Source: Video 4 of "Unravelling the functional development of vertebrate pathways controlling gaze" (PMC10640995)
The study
The authors use lampreys of different sizes and stages to examine when the circuits that control eye and orienting movements become functional, combining eye tracking, electrophysiology and tracer injections.

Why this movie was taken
It shows a large larva (161 mm long, most likely sea lamprey, Petromyzon marinus) in an ex vivo head preparation, with the brain and both eyes exposed in cold artificial cerebrospinal fluid. It is filmed from above through a stereo microscope. The anterior octavomotor nucleus, a vestibular nucleus, is stimulated electrically (four pulses, 10 Hz). Coloured dots are DeepLabCut tracking labels, not stains: four on each eye, plus a yellow one on the midline tissue, probably a reference for movement of the preparation. The white insets plot eye position: purple for the left eye (image left), green for the right eye (image right). No clock or scale bar is visible; the stimulus time is not marked in the frames seen.

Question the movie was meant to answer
Do the eyes move after the stimulation, and how do the movements of the two eyes compare?

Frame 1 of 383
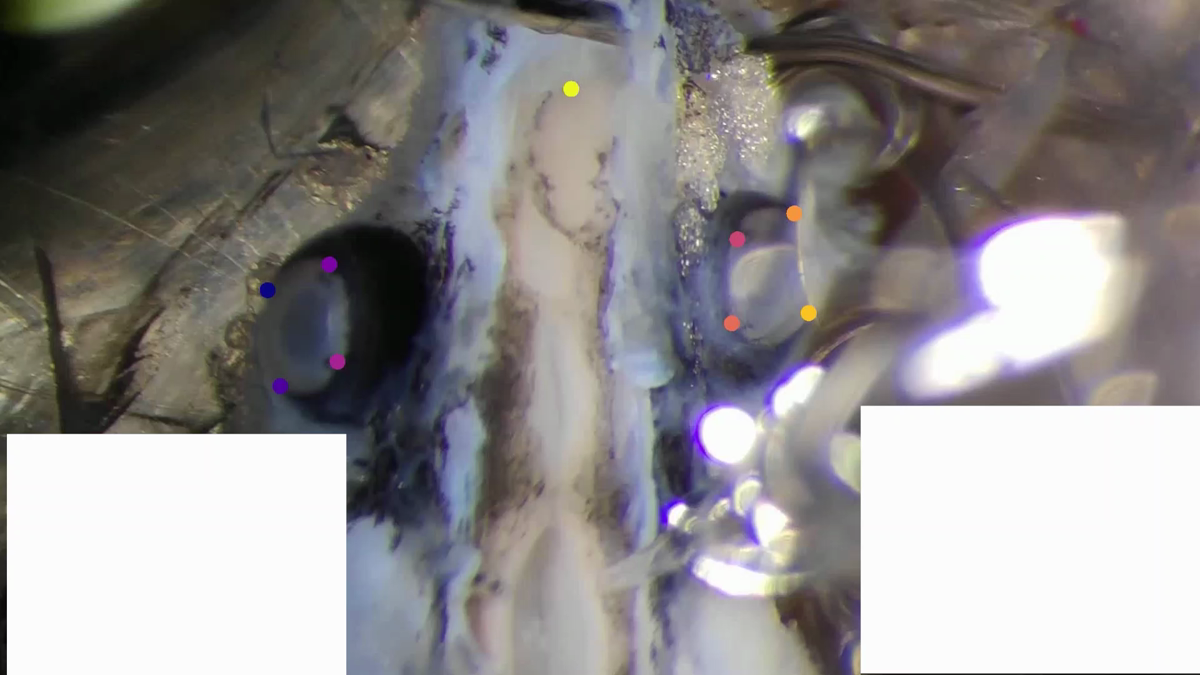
The vestibulo-ocular pathway of a large larval lamprey is laid open here. The exposed brain runs along the midline between cut cranial tissues, with an eye on each side, each showing a pale lens against a dark, pigmented eyecup. The head end is probably toward the yellow label, since the spindle-shaped opening at the other end looks like the fourth ventricle of the hindbrain.

In the intact animal, labyrinth hair cells sense head motion and drive the octavomotor nuclei through the eighth nerve. These nuclei excite or inhibit motoneurons in the oculomotor, trochlear and abducens nuclei, whose extraocular muscles rotate the eyes against the head movement and so steady gaze. Stimulating the anterior octavomotor nucleus bypasses the labyrinth and asks whether the central connections and muscles already work in a larva, whose eyes normally lie beneath skin until metamorphosis. A thin, tapering shaft reaching the hindbrain margin on the right-eye side may be the stimulating electrode.

The eyes serve as the baseline: both position plots are still empty, and a single frame cannot reveal movement. The four labels on each eye will follow its rotation, while the midline label should help separate true eye movement from a shift of the whole preparation.

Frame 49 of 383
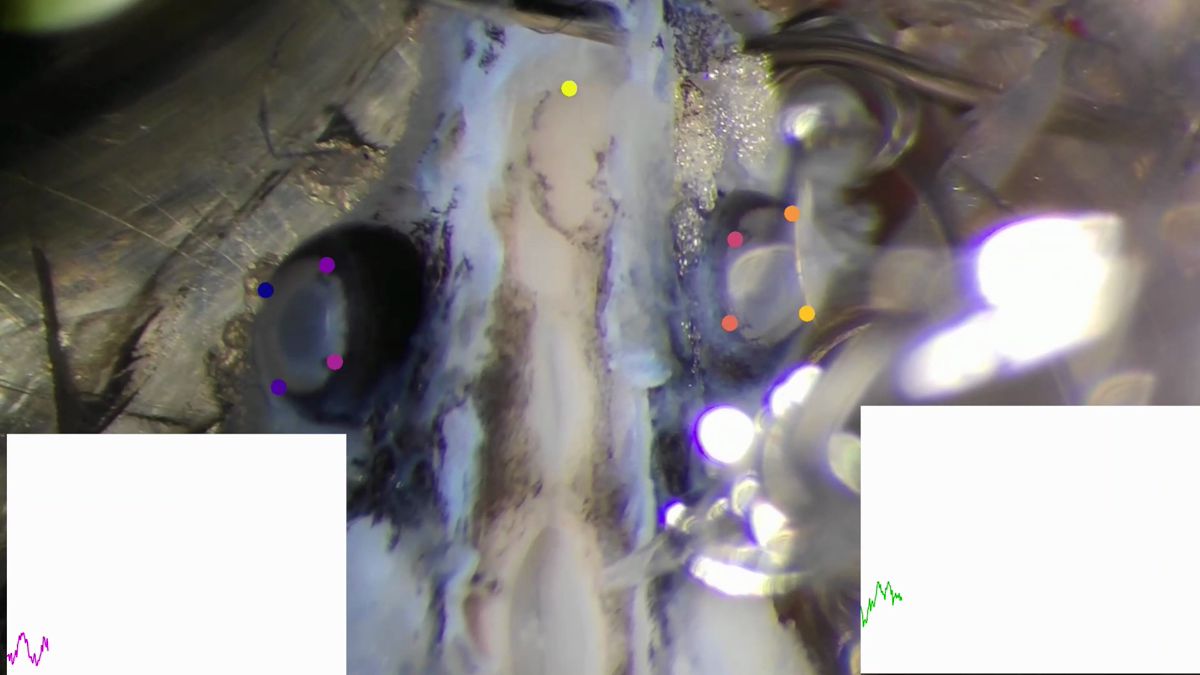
The eye-moving system appears to be at rest: neither eye makes a clear rotation. Each eye keeps its shape and its relation to the surrounding tissue, and the eye labels shift slightly together with the midline label and the brain, so the whole preparation moved a little rather than the extraocular muscles pulling on the eyes.

Both position traces have begun. The trace beside the left eye wavers around one level, while the one beside the right eye climbs over about the first 20 frames and then levels off. That climb is not good evidence about the right eye, because its fluctuations follow the caudal label on the medial rim of the left eye better than any label on the right eye. The right eye is safer to read from its own labels, and those stay quiet.

This stretch probably precedes the pulses, though a stimulus too weak to recruit the motoneurons would look the same. The quiet eyes also suggest that little spontaneous movement will confuse a later evoked response.

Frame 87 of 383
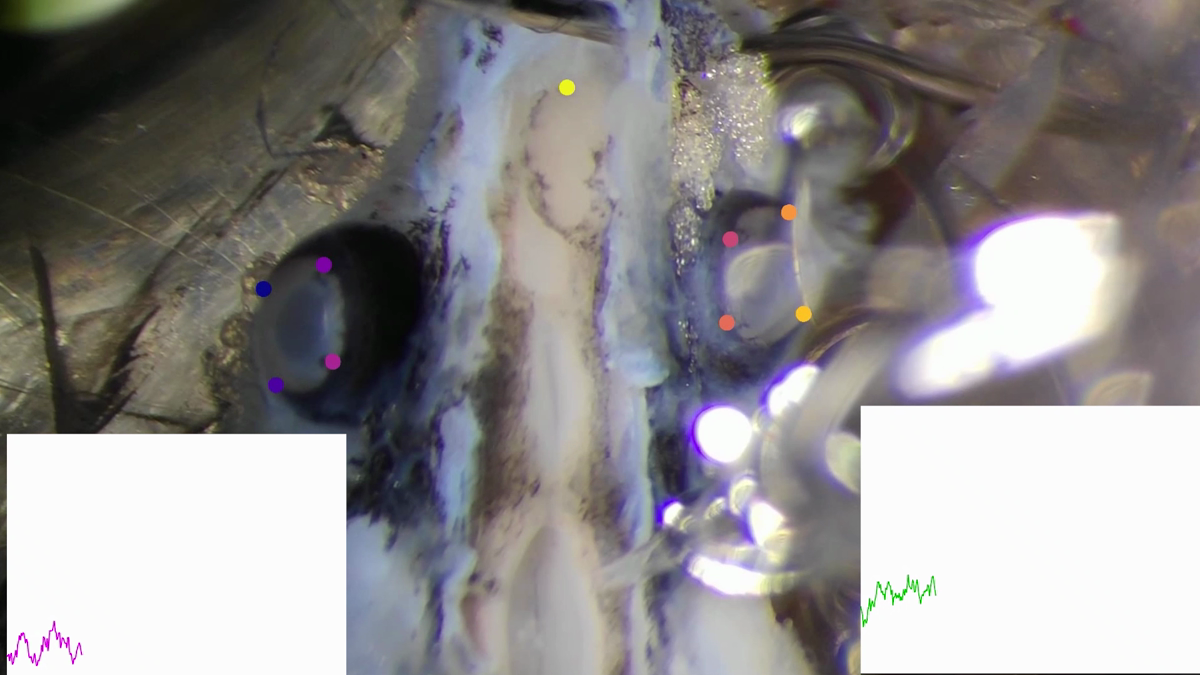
The oculomotor system remains at rest, with no clear sign yet of a vestibular command reaching the extraocular muscles. Both eyes keep their orientation and the width they expose to the camera, and their labels shift slightly in the same direction as the midline label and the brain, as expected if the whole preparation is moving a little. The trace beside the left eye rises briefly and falls back, while the one beside the right eye fluctuates around its new level.

Neither trace shows a large step or a run of pulse-like deflections, and the right eye's own labels show none either, so the motoneurons are probably not receiving a synchronised volley from the octavomotor nucleus. Any tonic firing that holds the eyes in place would be invisible here. These small fluctuations set the noise level that an evoked movement of either eye must exceed.

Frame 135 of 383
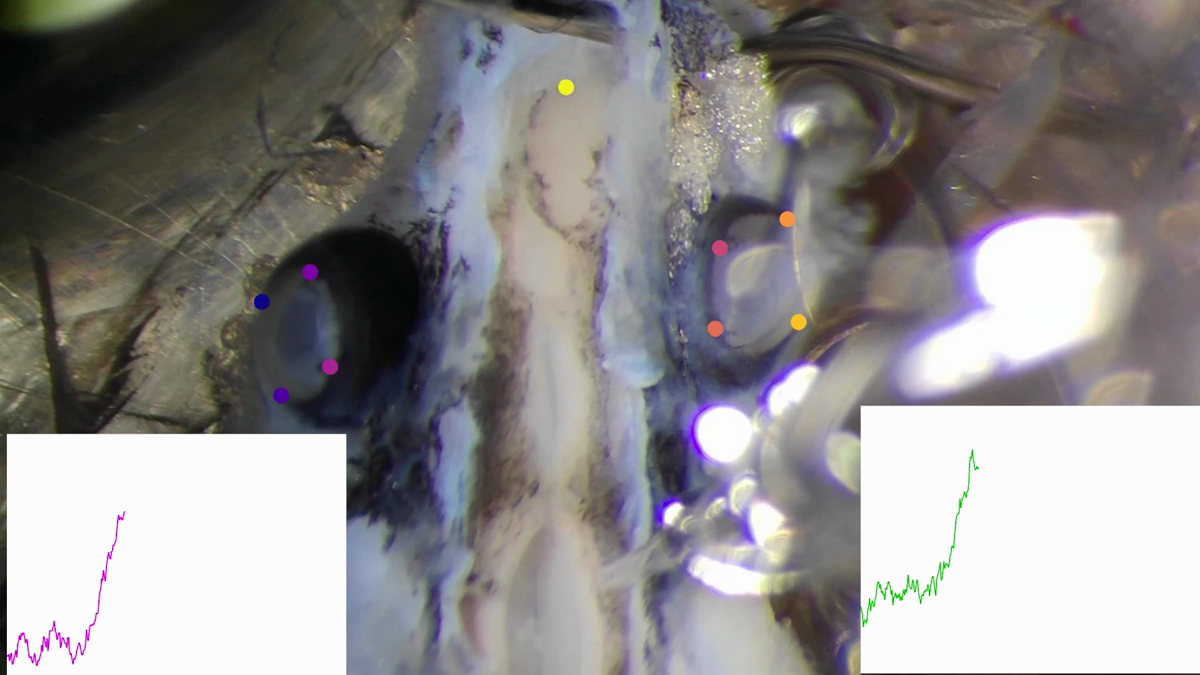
The extraocular muscles of both eyes are now contracting, very probably because the stimulated octavomotor nucleus has begun to drive their motoneurons. The labels of both eyes leave their noise almost together, shortly after frame 90, and pass half of their travel near frame 110, while the midline label and brain hardly move, so the eyes are turning in the head.

Both eyes swing toward the hindbrain by about a tenth of their length. They also roll in opposite senses: the rostral part of the left eye's medial rim swings away from the midline and its exposed face narrows by about a sixth, whereas the right eye's medial rim swings toward the midline and its face widens by about an eighth. This fits the left eye turning down and the right eye turning up, the paired pattern that would compensate a roll of the head. In adult lampreys the dorsal rectus is active during such a roll, and stimulating this nucleus moves the eyes [PMC9365791]. Current spreading to motor nuclei or nerves could still contribute.

The trace beside the right eye climbs too, but it copies the caudal-medial label of the left eye, so the two traces are not a left-right comparison. The rise shows no four separate twitches, perhaps because contractions fuse. Larval muscles can evidently move these eyes before metamorphosis.

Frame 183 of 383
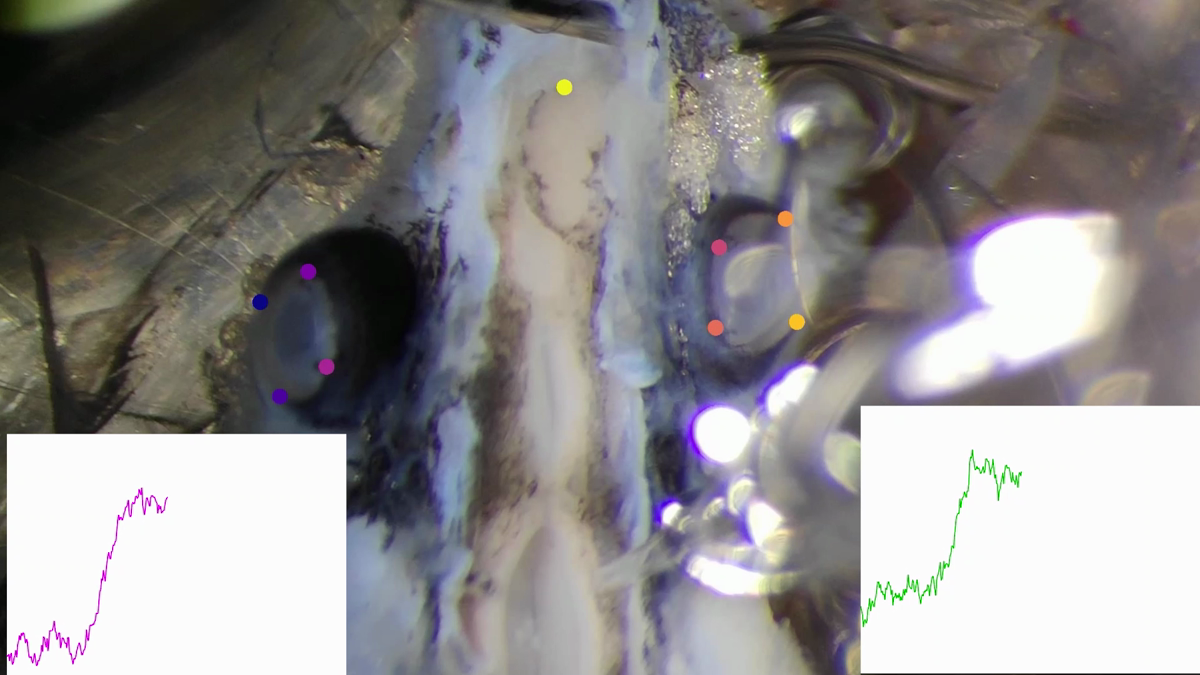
The extraocular muscles are now largely holding both eyes in their new position, so the response has passed from a fast pull to a plateau. Both eyes turn a little further and reach their greatest excursion together, near frame 150. The left eye then holds its narrowed, downward-rolled position, while the right eye begins to yield: by the end of the interval it has given back about a quarter of the widening of its exposed face. Both eyes also slip slightly rostrally from their peak.

Holding an eye off its resting position usually takes continued muscle tension against the elastic pull of the orbital tissues. Motoneurons may therefore still be firing, driven by pulses still arriving or by activity that outlasts them in vestibular circuits. Slow relaxation of cold muscle, or little elastic recoil in the dissected orbit, could also keep the eyes there. Without a stimulus mark or clock, these cannot be separated.

The shared peak and hold show that bilateral coordination extends beyond the onset. The right eye's small early return is already beyond its baseline noise.

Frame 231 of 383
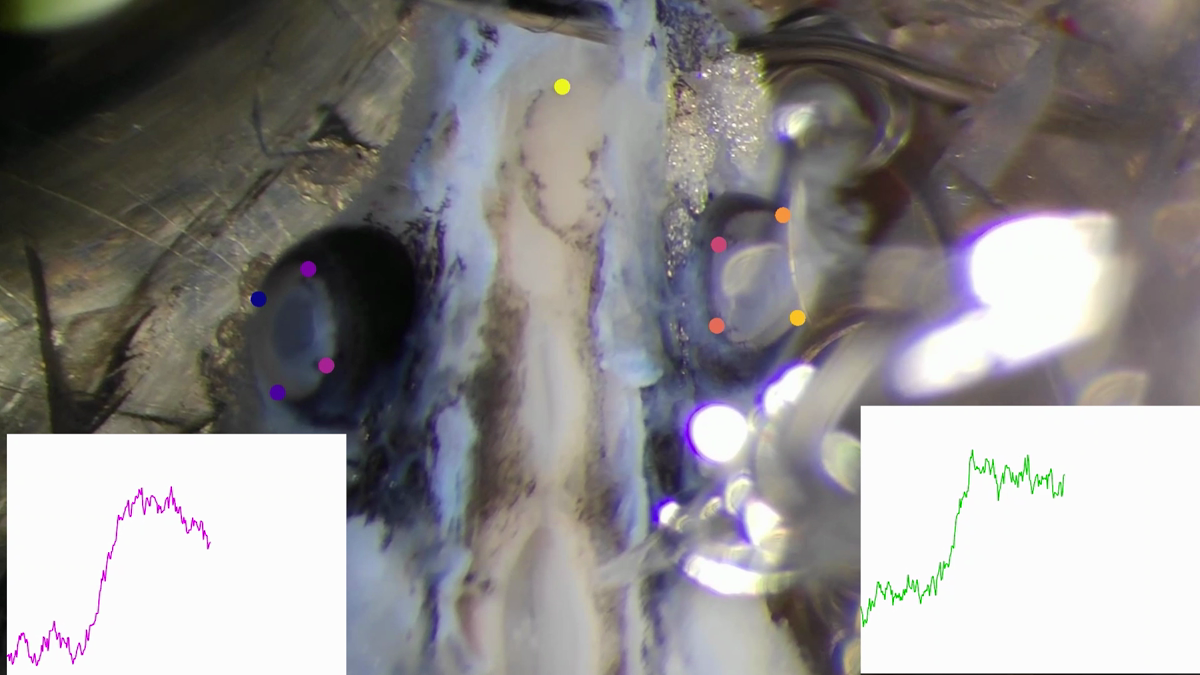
Both eyes are now letting go, and the right is ahead of the left, so tension in the extraocular muscles is probably fading unevenly. The right eye has lost roughly two fifths of its caudal excursion and nearly a third of its widening. The left eye, after a last brief peak in its trace, has lost about a quarter of its caudal excursion and less of its narrowing. The return is far slower than the evoked movement.

The trace beside the right eye seems to hold here, but it follows the medial rim of the left eye. That rim lags the left eye's lateral edge, so the two traces differ because parts of the one eye return at different rates, not because the right eye stays put.

A slow decline fits motoneuron drive waning as cold muscle relaxes and orbital tissue pulls the eyes back, rather than antagonist muscles actively driving them. It also argues against either orbit simply lacking recoil. The right eye may lose drive sooner, or its orbit may recoil more strongly after dissection.

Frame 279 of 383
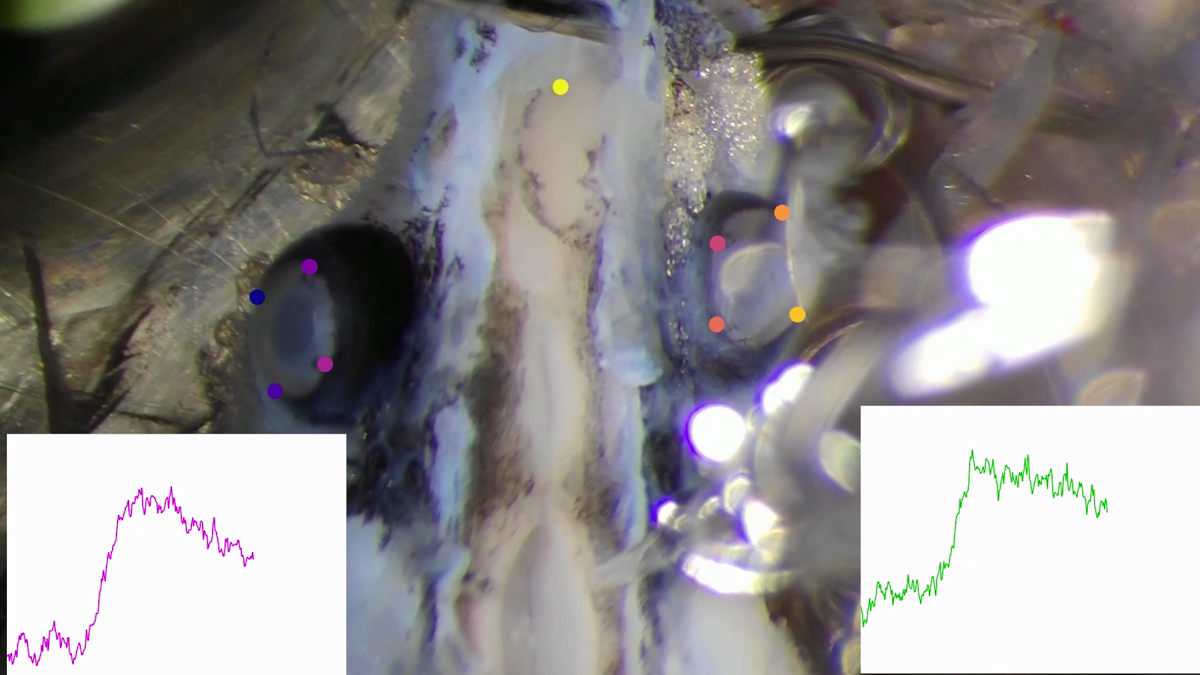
Muscle tension is probably still fading on both sides, but the two parts of the movement return differently. The right eye has now lost about two thirds of its caudal excursion, while its face stays widened, having given back only about a third. The left eye has lost about two fifths of its caudal excursion and about a third of its narrowing, so its downward roll is relaxing too. The midline label barely moves along the head, so this return is mostly in the eyes.

Both traces decline, and both do so because they follow caudal labels on the left eye.

A caudal swing and a roll that decay separately suggest that different muscles shape them, for example the recti that swing the eye along the head and those that turn it up or down. Those muscles may lose drive at different times or relax at different rates. Neither eye snaps back or makes a second step, which fits passive recoil as motoneuron firing wanes better than a reset by antagonist muscles. Both remain off their resting position, so recovery is far slower than the evoked movement.

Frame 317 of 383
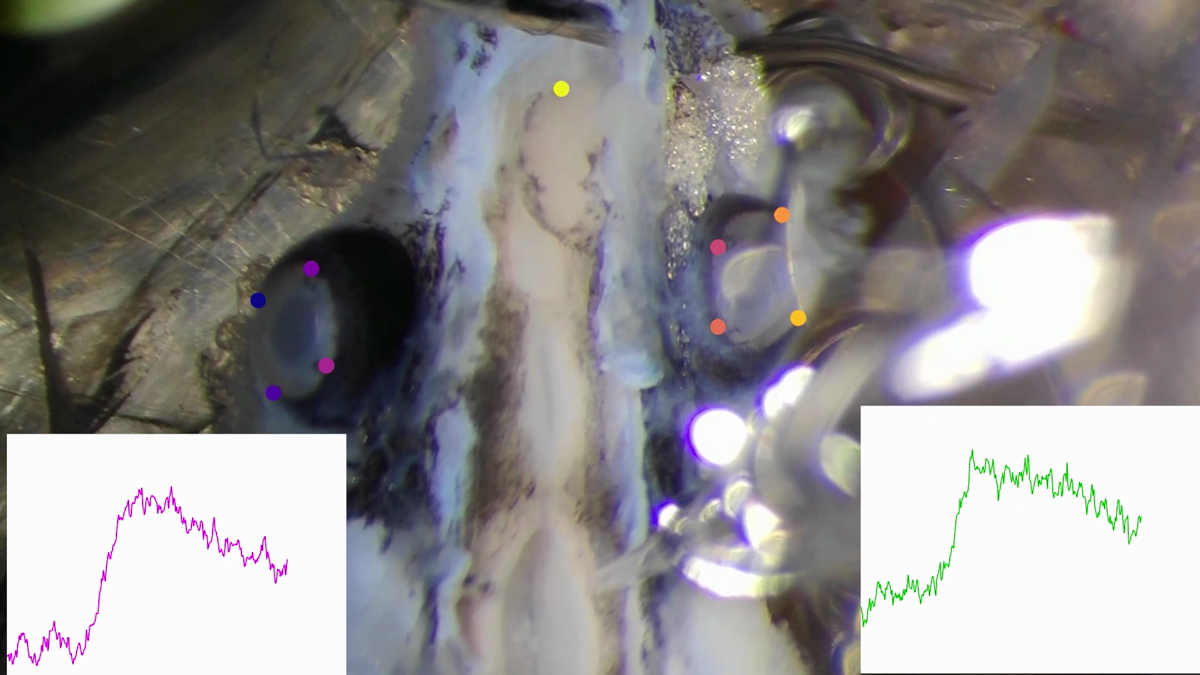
The left eye is still relaxing slowly, while the right eye has almost stopped returning. The left eye now keeps about half of both its caudal excursion and its narrowing. The right eye keeps about a third of its caudal excursion and about two thirds of its widening, nearly as before. The actual changes are small: the eye labels mostly move caudally along with the midline label and brain late in the interval, so nearly all the visible displacement is the preparation shifting.

The two eyes therefore do not converge on one recovery curve. The right eye's caudal swing returned earlier, but its upward roll persists, which could reflect continued firing of the motoneurons for that direction or weak recoil of the orbit in it.

Neither eye makes a fast return or a second evoked step, so there is still no sign of a resetting movement or another effective volley from the octavomotor nucleus. Both eyes remain off their resting position, which fits waning tension in cold muscle or weak elastic recoil, and the movie cannot tell these apart.

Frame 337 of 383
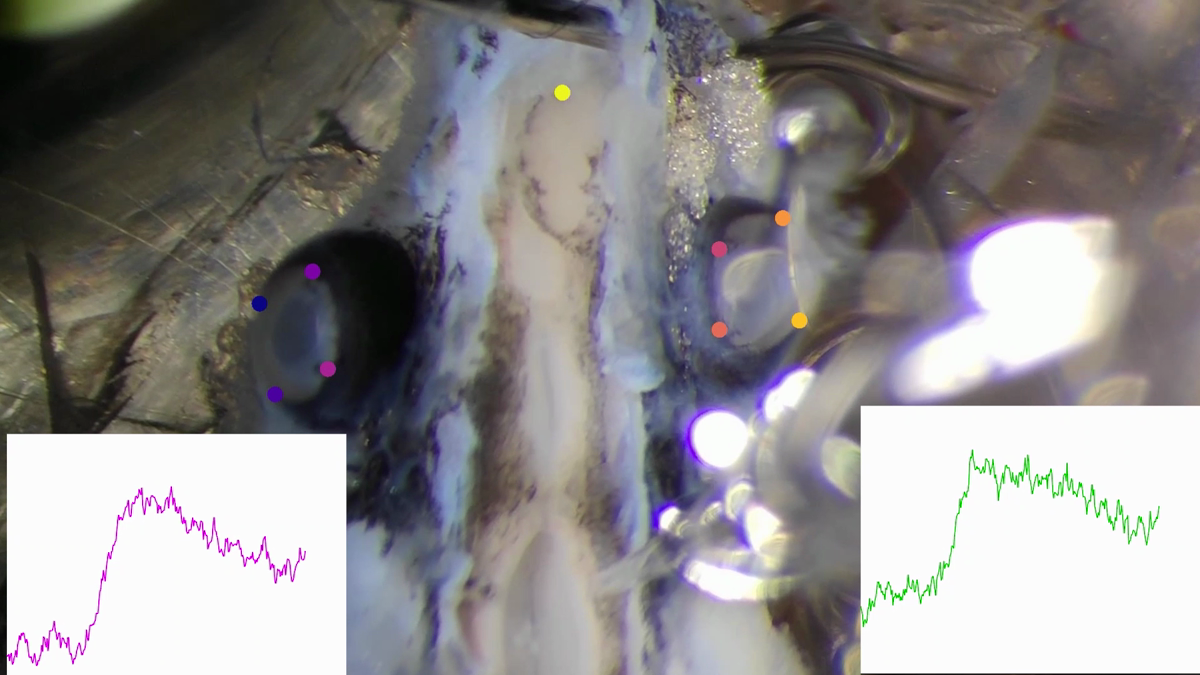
The eyes' slow return has paused, and the extraocular muscles are probably settling at a low residual tension rather than receiving a new command. The left eye's face keeps the same narrowing and the right eye's widening falls only a little. Both traces, which follow the left eye, dip and then turn up near the end, but the upturn is hardly larger than the noise.

The labels on both eyes move caudally with the midline label and brain, and the rostral tissue shifts more than the hindbrain. The upturn could therefore be uneven preparation movement left in the position measure, rather than renewed drive from the octavomotor nucleus.

A stall away from rest fits weak elastic recoil meeting friction in the dissected orbits, or motoneurons still firing at a low rate. Both eyes stall at about the same time, but in different positions: the right has returned further along the head, and the left further in roll.

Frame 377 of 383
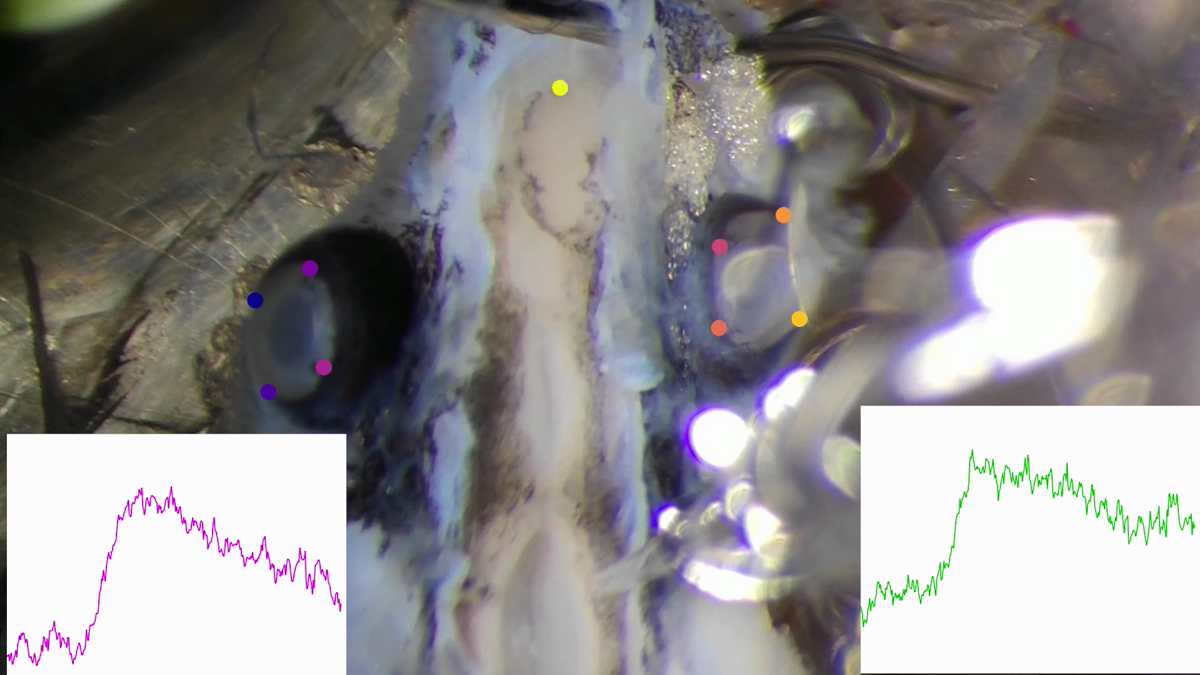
The left eye has resumed its slow return, while the right eye's roll still holds, so muscle tension is probably fading further on the left. The caudal edge of the left eye creeps away from the midline and its face widens again, undoing about two thirds of the evoked narrowing by the end of the interval. The right eye keeps more than half of its widening and hardly turns.

The trace beside the left eye slides to about two thirds of its rise lost. The trace beside the right eye rises and falls back to somewhat under half lost, again with the medial rim of the left eye. How far either eye returns along the head is uncertain, because the rostral tissue now slides forward more than the hindbrain and the preparation stretches between them.

The left-right difference could reflect longer motoneuron firing on the right, or unequal muscle relaxation or orbital recoil. Overall, both larval eyes make one nearly synchronous movement and recover slowly and unevenly. That fits a working vestibular pathway to the extraocular muscles, although the movie alone cannot exclude current spread to motor nuclei or nerves.

